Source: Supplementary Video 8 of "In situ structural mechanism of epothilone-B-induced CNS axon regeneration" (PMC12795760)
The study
The authors grow thalamus neurons from embryonic day 15.5 mice in culture, cut axons with a fine glass needle (axotomy), clear away the part distal to the cut, and use light and electron microscopy to examine the axons with or without epothilone B (EpoB), a microtubule-stabilizing drug, usually at 1 nM.

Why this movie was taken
To follow labelled tubulin inside living axons. Green is Tubulin Tracker, a live-cell fluorescent dye for tubulin. Four stacked panels, top to bottom: Ax(+)EpoB(+), cut with drug; Ax(+)EpoB(-), cut without drug; Ax(-)EpoB(+), uncut with drug; Ax(-)EpoB(-), uncut without drug. A dotted white vertical line in the top two panels marks the cut site. Recording of cut axons began immediately after axotomy, one image every 30 s; the printed clock runs from 0 to 1770 s. Scale bar 10 µm.

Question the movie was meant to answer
How is labelled tubulin distributed along the axon, and does it move over 30 min, in each of the four conditions?

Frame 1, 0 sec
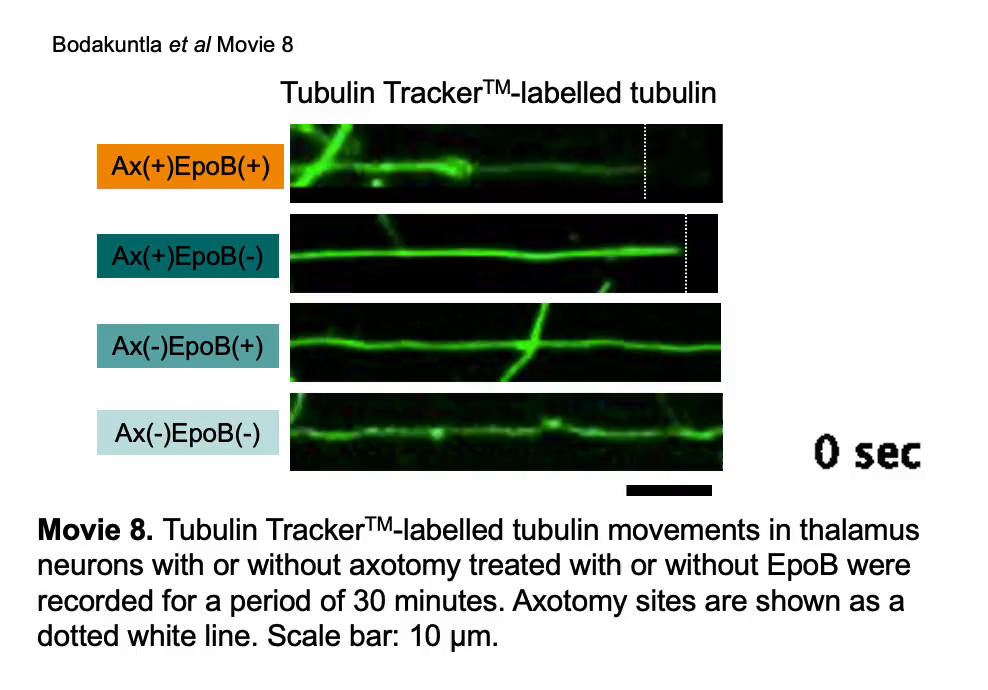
Each axon here is a long process of a thalamic neuron, held up by a bundle of overlapping microtubules that mostly point their growing plus ends away from the cell body. These polymers stiffen the axon and carry motor-driven transport, while their ends exchange tubulin with a soluble pool. Cutting opens the membrane, and in other injured axons calcium entry breaks down microtubules near the wound before the stump reseals and rebuilds. EpoB binds β-tubulin and stabilizes polymer, so the experiment asks whether it changes where tubulin sits and moves after injury.

At the start, the cut axon with EpoB already has an uneven tubulin distribution: strong label ends in a swelling about 20 µm short of the cut, and only a thin, weak strand continues to the cut. That strand may be depleted of microtubules, with tubulin held back in the swelling, but one frame cannot show how this arose. The cut axon without drug stays strongly labelled almost to its severed tip. The uncut axon with EpoB is nearly uniform, apart from a crossing neurite, whereas the uncut untreated axon is patchy, with small varicosity-like spots. Tubulin Tracker dyes are generally taxane-based and share EpoB's binding site, so brightness between conditions is not a direct measure of tubulin amount.

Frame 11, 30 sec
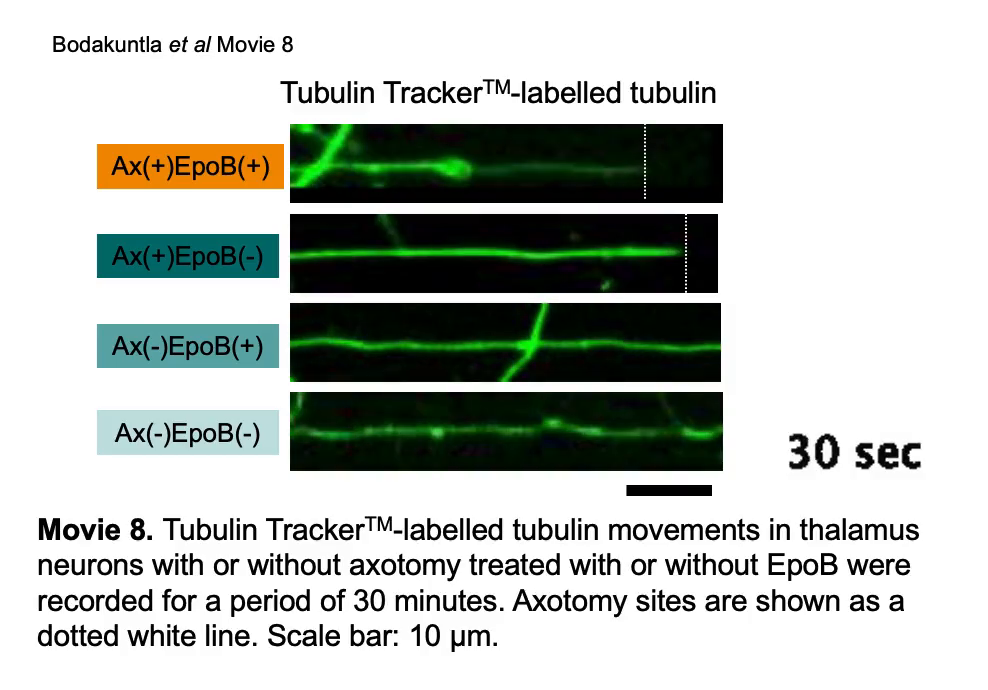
None of the four axons has clearly reorganised its microtubules after 30 s. All four lose roughly 7–14% of their label together in this first step, so the dimming of the weak strand in the cut axon with EpoB, about 16%, is mostly shared and probably reflects display or early bleaching, with at most a small loss of polymer or bound dye in the strand itself. The bulb in that axon looks slightly smoother, but it holds the same total label and its front stays about 20 µm from the cut. Tubulin is therefore neither draining visibly from strand to bulb nor moving back from the wound at this time.

The cut axon without drug keeps its label up to the same tip, so half a minute has brought no visible microtubule loss there, although calcium-driven breakdown in other injured axons can begin within minutes. The two uncut axons hold their patterns, and the untreated one's bright spots stay in place, which argues against rapid bulk tubulin movement on this timescale.

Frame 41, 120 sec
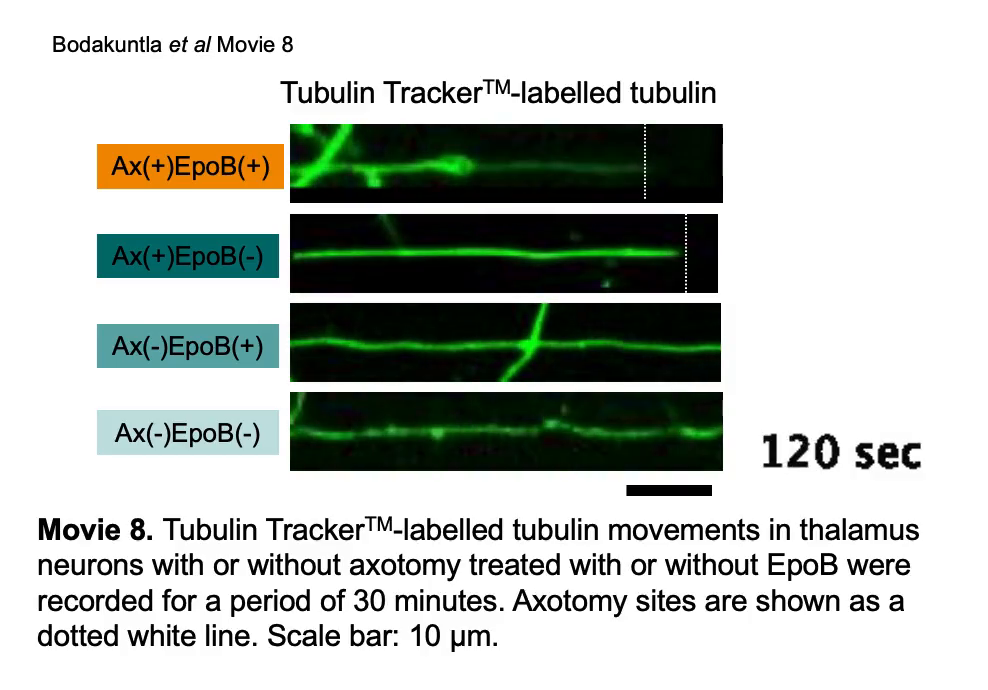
The cut axon with EpoB has changed little since its first half minute: its bulb holds position about 20 µm from the cut, while the strand beyond becomes a few per cent weaker and more diffuse without breaking or pulling back. A continuous remnant therefore still reaches the wound, probably holding few microtubules or mostly soluble tubulin, and the bulb shows no sign of advancing along it. Closer to the cell body, a short side process looks strongly labelled at 90 and 120 s. Its spot was already present at 0 and 60 s, and the edge of the recorded area still cuts across it, so this is probably an existing branch and its apparent gain of tubulin cannot be trusted.

The cut axon without drug keeps its polymer to the same tip, with neither dieback nor a bulb after two minutes. The uncut drug-treated axon is steady. In the uncut untreated axon, the main varicosity-like spots stay put, and a faint spot appears about 2–3 µm off the shaft beside the off-line kink by 90–120 s, perhaps a thin side process carrying a little tubulin.

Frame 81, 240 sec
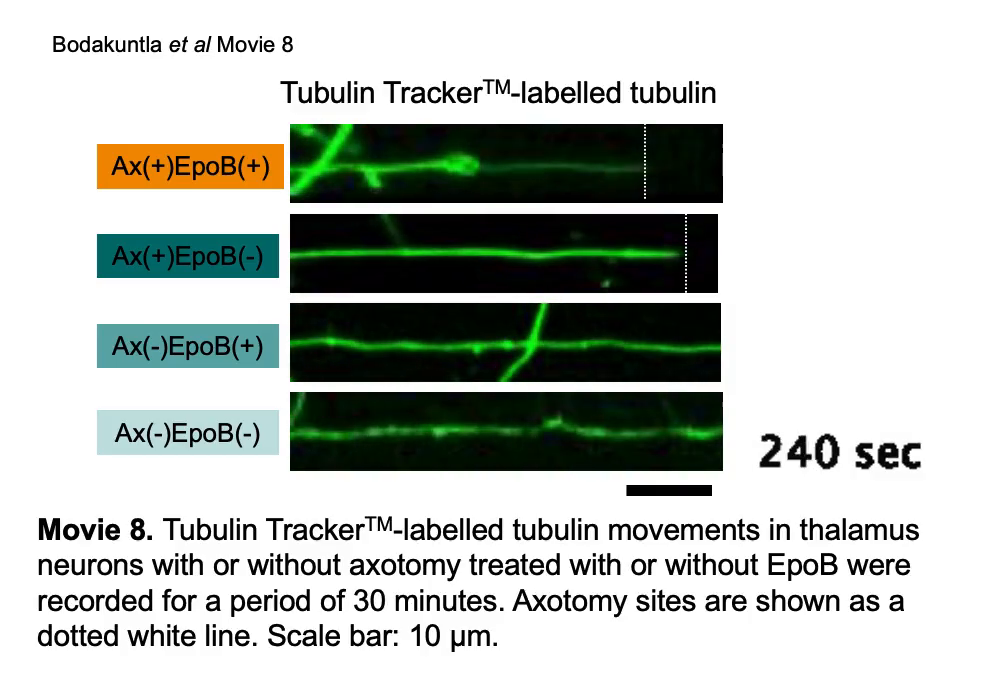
The uncut axon with EpoB now shows the clearest activity: its nearly uniform label gives rise to small bright spots beside the crossing neurite. One appears about 2 µm away by 150 s, two lie about 2 and 4 µm away at 180 s, and by 240 s the farther one is about 6 µm away, with another spot some 23 µm away. The rest of the axon stays continuous, so small packets are probably changing against a stable microtubule bundle. They could be short microtubules or tubulin clusters, or organelles that locally swell the axon or take up dye. Thirty-second sampling cannot show whether one spot travelled or new ones formed.

The cut axon with EpoB keeps its bulb just under 20 µm from the wound. The strand is a little weaker again, about 13% below its 30 s level, while the bulb is about 12% brighter. Slow loss of polymer or bound dye from the strand therefore remains likely, and general bleaching does not explain the bulb's gain. The side process stays bright. The cut axon without drug is unchanged to its tip, and the uncut untreated axon shows only small local fluctuations.

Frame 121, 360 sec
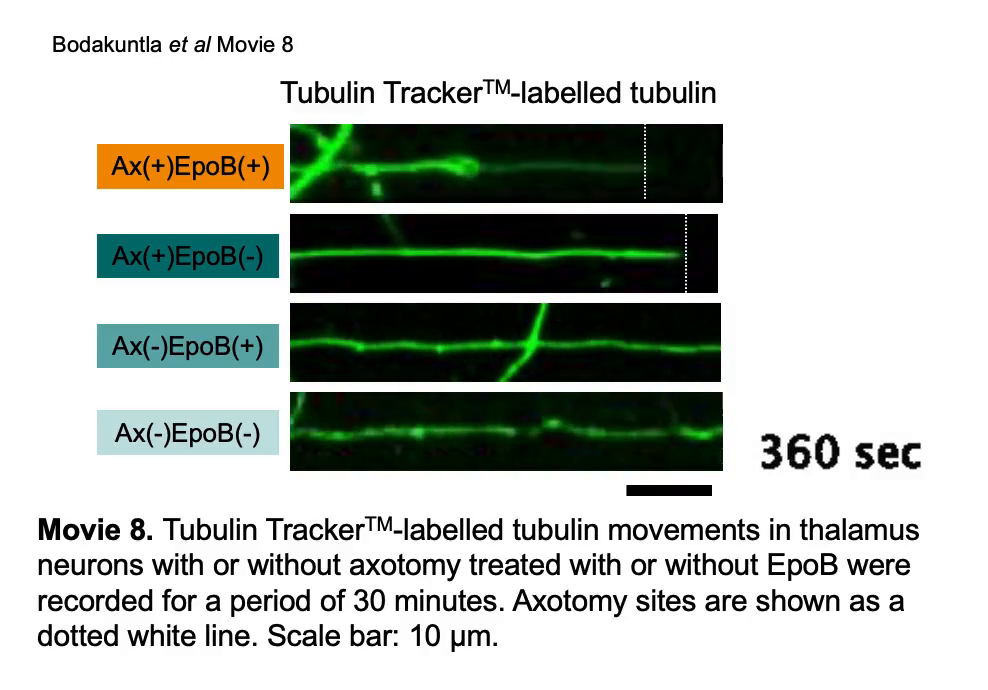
The uncut axon with EpoB is probably carrying discrete cargo along a microtubule bundle that itself holds still. The spot about 6 µm from the crossing neurite moves about 3 µm away between 270 and 300 s, creeps another micrometre by 330 s, then stops; another spot appears about 20 µm away by 330 s. This start-stop motion suits motor-driven organelles, tubulin clusters or short microtubules better than bulk tubulin flow, so the drug has not frozen everything inside. The untreated uncut axon does something similar: its largest bright spot steps about 2 µm along the shaft between 240 and 270 s and then stays, so its main spots are not all fixed as I said earlier. Label just before its kink also thins, opening a weak gap of 2–3 µm by 360 s.

In the cut axon with EpoB, the bulb holds its place, with a dimmer centre inside a brighter rim that may reflect looped microtubules. The side process splits into a base and a distal spot at 300 s and again at 360 s; local polymer loss or defocus could explain both. The cut untreated axon remains steady to its tip.

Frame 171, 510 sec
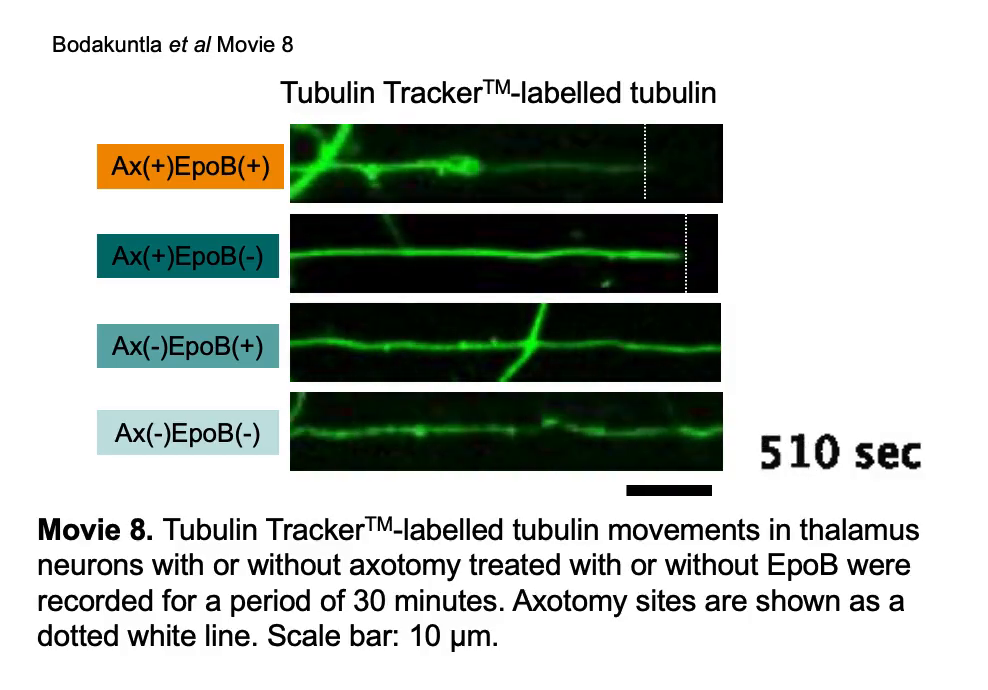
The uncut axon with EpoB now carries several small packets at once, and their shifts run both toward and away from the crossing neurite. The spot that had stopped about 10 µm away at 360 s is no longer there at 390 s, when bright spots lie about 6 and 14 µm away, so it may have run either way. The plainest hint of reversal comes later: spots about 16 and 10 µm away at 450 s both lie 3–4 µm closer at 480 s, and then farther out again at 510 s, while the nearest spot hardly moves, so the axon itself has not slipped. Such back-and-forth motion suits cargo pulled by opposing kinesin and dynein better than one-way tubulin flow, though spots could be swapped between samples.

In the cut axon with EpoB, the side process shortens to a stub with a faint outer spot, so retraction or refocusing fits better than lasting loss. The bulb stays just under 20 µm from the wound but becomes more evenly filled and then lumpy on its cell-body side, suggesting internal rearrangement without regrowth. The cut untreated axon holds to its tip. The uncut untreated one keeps its main spots in place and its weak gap before the kink.

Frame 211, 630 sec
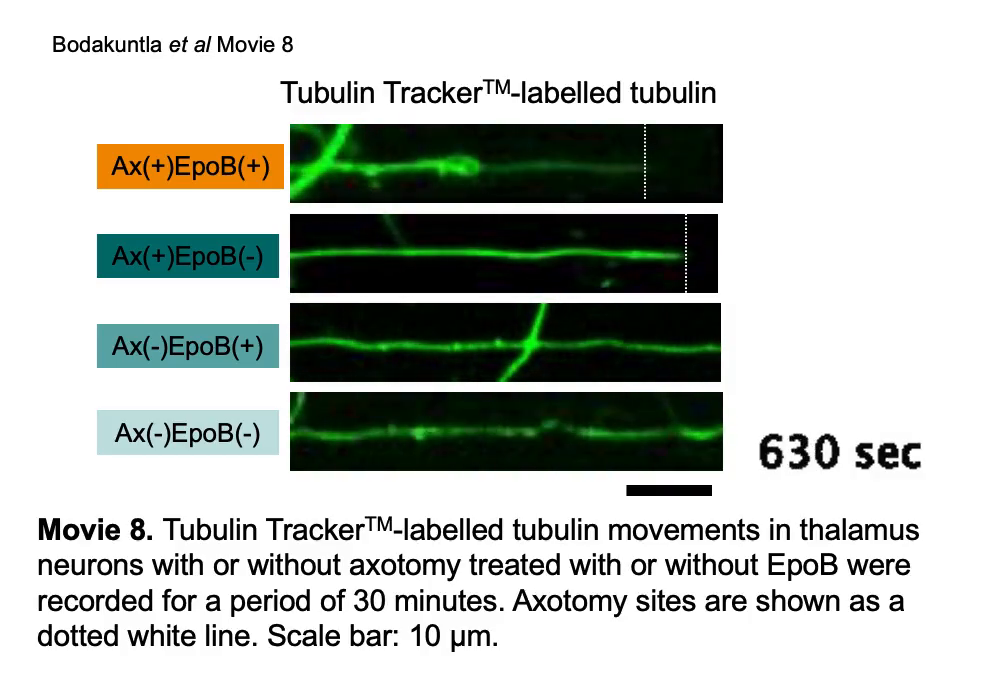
The uncut untreated axon is locally redistributing its labelled tubulin while its overall course holds. At 510 s a weak gap of 3–4 µm separates the beaded stretch from a bright, off-line kink. Spots and weaker label bridge that gap over the next two minutes, while the kink dims, clearly by 600 s, and becomes a low arch. Short microtubules may be sliding or a buckled bundle relaxing, but local assembly and loss, or a shift in focal depth, could give the same pattern. The largest varicosity-like spot stays put, so this is not bulk flow.

The uncut axon with EpoB keeps moving packets: the nearest creeps about half a micrometre toward the crossing neurite, the next moves out about 2 µm, and the farthest shifts 2–3 µm in both directions. Its shaft beyond the neurite has lost about a quarter of its label, more than the near side, so polymer or bound dye may be falling there. In the cut axon with EpoB, the bulb remains in place, its brighter rim shows again, and the strand keeps most of its label. The cut untreated axon still reaches its tip without dieback, though its shaft is about 12% dimmer than at the start.

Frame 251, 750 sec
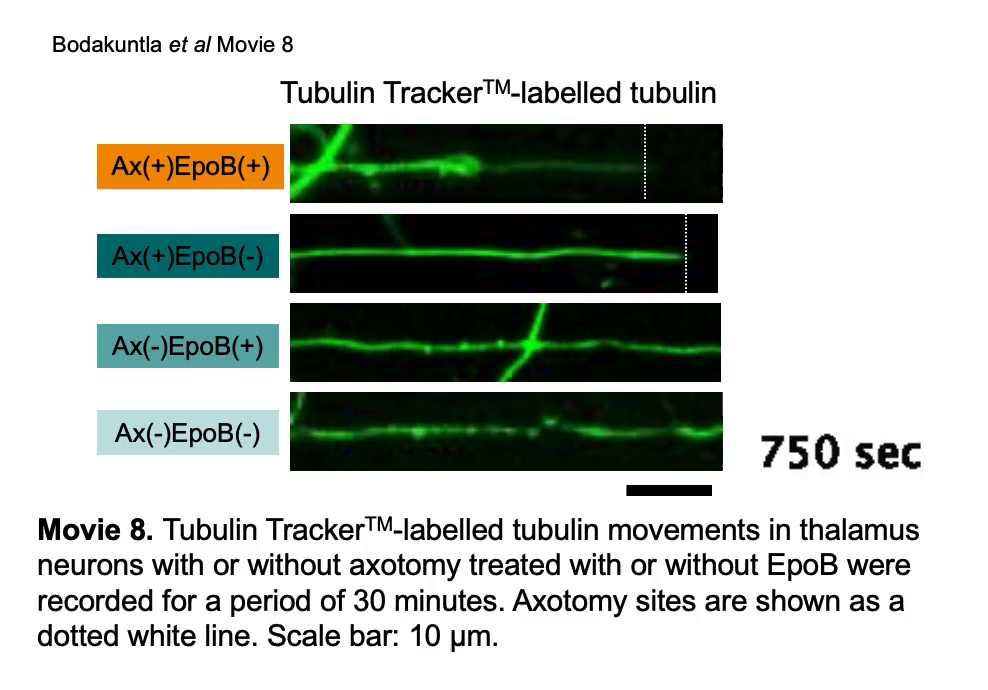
The uncut axon with EpoB shows its clearest directed movement so far. A spot about 20 µm from the crossing neurite at 630 s lies about 3 µm closer at 660 s, 2 µm closer again at 690 s and at 720 s, and stops about 12 µm away by 750 s. If this is one packet, it covers 8 µm in two minutes, about 0.07 µm/s on average, always in one direction, which suits motor-driven cargo with pauses and is too persistent for diffusion. The nearest spot creeps slowly toward the neurite, and the bundle stays continuous.

The uncut untreated axon partly undoes its recent rearrangement. A continuous bridge of label reaches toward the kink at 660–690 s, but by 750 s it has broken into separate spots, one lying just before the kink, and the kink has brightened again. This reversal weakens a lasting straightening and favours small labelled packets shuttling locally, or the kink moving in and out of focus. The largest varicosity-like spot stays in place.

In the cut axon with EpoB, the bulb keeps its brighter rim and a lump on its cell-body side, still in place, and the strand persists without regrowth. The cut untreated axon remains labelled to its tip while its shaft slowly dims.

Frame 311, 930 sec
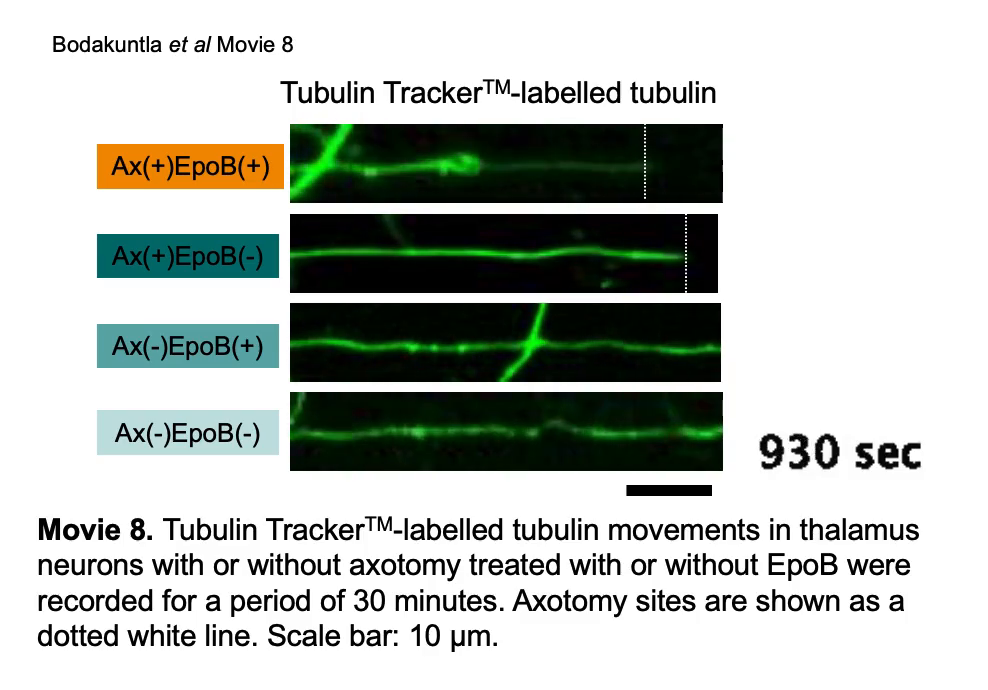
The uncut axon with EpoB keeps changing its small cargo on an unbroken microtubule bundle. The spot nearest the crossing neurite, which has been creeping toward it, stays through 900 s but is gone at 930 s, so it has probably merged into the crossing label, although lost label or focus is possible. Farther out, spots again run inward, from about 18 µm away at 780 s to 14 and then 10 µm by 840 s if they are one packet, and three lie roughly 8, 11 and 14 µm away at 930 s.

The uncut untreated axon fluctuates again: its kink dims to an arch by 840 s, brightens by 870 s and is a weak arch at 930 s. This back-and-forth fits local shuttling, flexing or focus better than steady net transport. The largest varicosity-like spot still holds.

In the cut axon with EpoB, the bulb becomes lobed with a ring-like rim at 930 s, consistent with looped microtubules rearranging in place. The side stub is reduced to a spot on the shaft, but the strand persists. The cut untreated axon shows neither dieback nor a bulb, but its shaft now bows more than at the start while its tip sits slightly closer to the cut, so the bundle is slackening or being pushed from behind, not pulled back.

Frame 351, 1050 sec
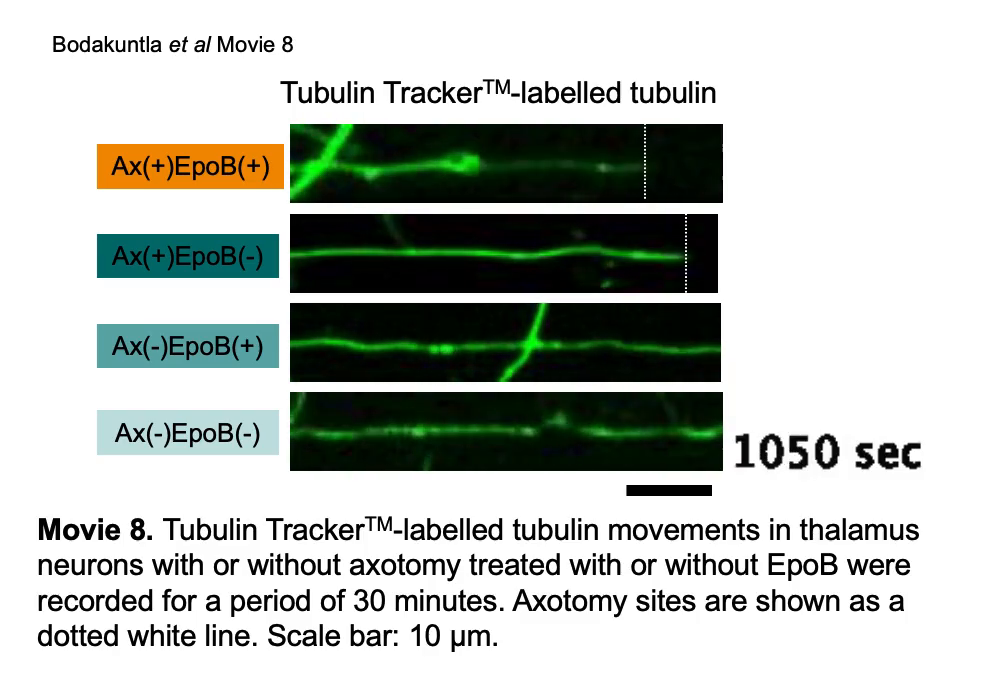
The cut axon with EpoB now appears to carry cargo toward the wound through the weak strand. A small bright spot appears about 7 µm past the bulb at 1020 s; by 1050 s one lies about 15 µm past it, 5 µm short of the cut. If this is one object, it covers about 8 µm in 30 s, roughly 0.26 µm/s. That is faster than plus-end growth in hippocampal axons (about 0.11 µm/s, PMC4893161) and too directed for diffusion, so it suits a kinesin-driven organelle, tubulin cluster or short microtubule; a companion recording from the same study shows kinesin-1 coinciding with such tubulin spots. Transport needs tracks, so my suggestion that the strand held mostly soluble tubulin looks less likely. Two appearances cannot exclude separate spots or drifting debris. The bulb becomes more compact, brightest at its far end, but stays in place.

The uncut axon with EpoB gathers its three spots into one cluster by 990 s, then a pair about 10–12 µm from the crossing neurite, so packets still shift on a steady bundle. The uncut untreated axon's kink brightens and peaks again. The cut untreated axon still reaches its tip, but its bundle bows further off its line about 10 µm from the cut.

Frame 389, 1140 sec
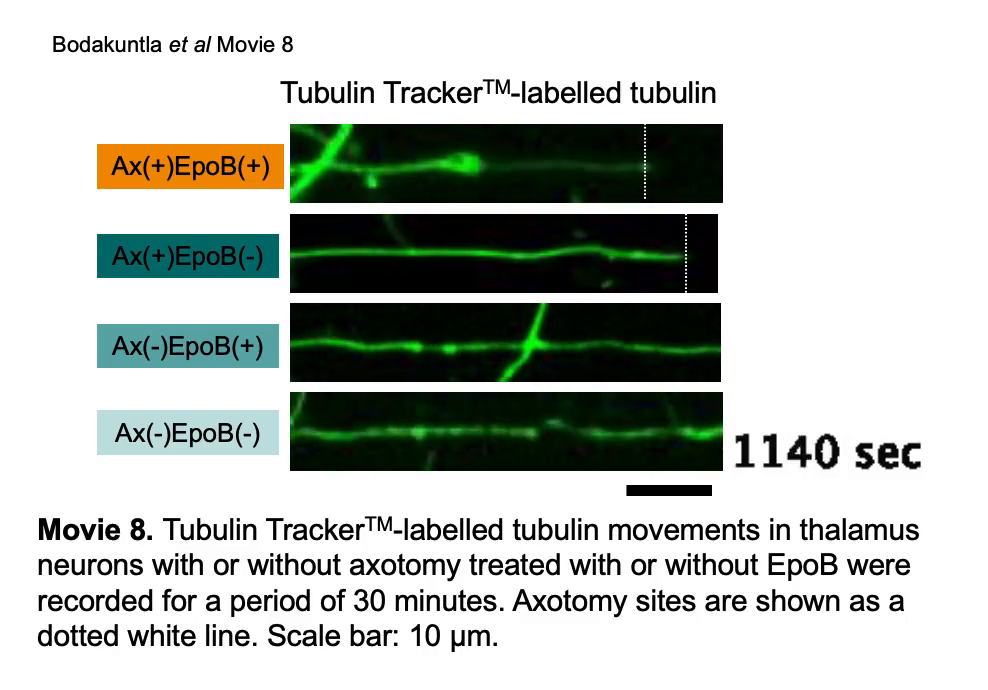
The cut axon with EpoB probably delivers its cargo to the wound. The spot 5 µm short of the cut at 1050 s is gone by 1080 s, when a weaker spot sits at the cut and remains there through 1140 s. Three successive positions toward the wound strengthen the case for one motor-driven packet stopping at the severed end, though its dimming leaves identity uncertain. The bulb tapers briefly, then rounds up without advancing, so cargo delivery is not regrowth. The side process is back at the very end of the interval with a spot about 2 µm off the shaft. Its loss was therefore not lasting, and refocusing or renewed extension are both possible.

The cut axon without drug is starting to deform near its end. Its shaft bends sharply about 10 µm from the cut, where the label narrows to a weaker neck, while a brighter stretch lies about 6 µm from the cut. Microtubules there may be buckling or thinning, but label still reaches the tip, so this is not dieback.

The uncut axon with EpoB splits its paired spots by 1110 s: one stays near 10 µm from the crossing neurite while the other moves to about 14 µm. The uncut untreated axon's kink flattens again as label beyond it fills in.

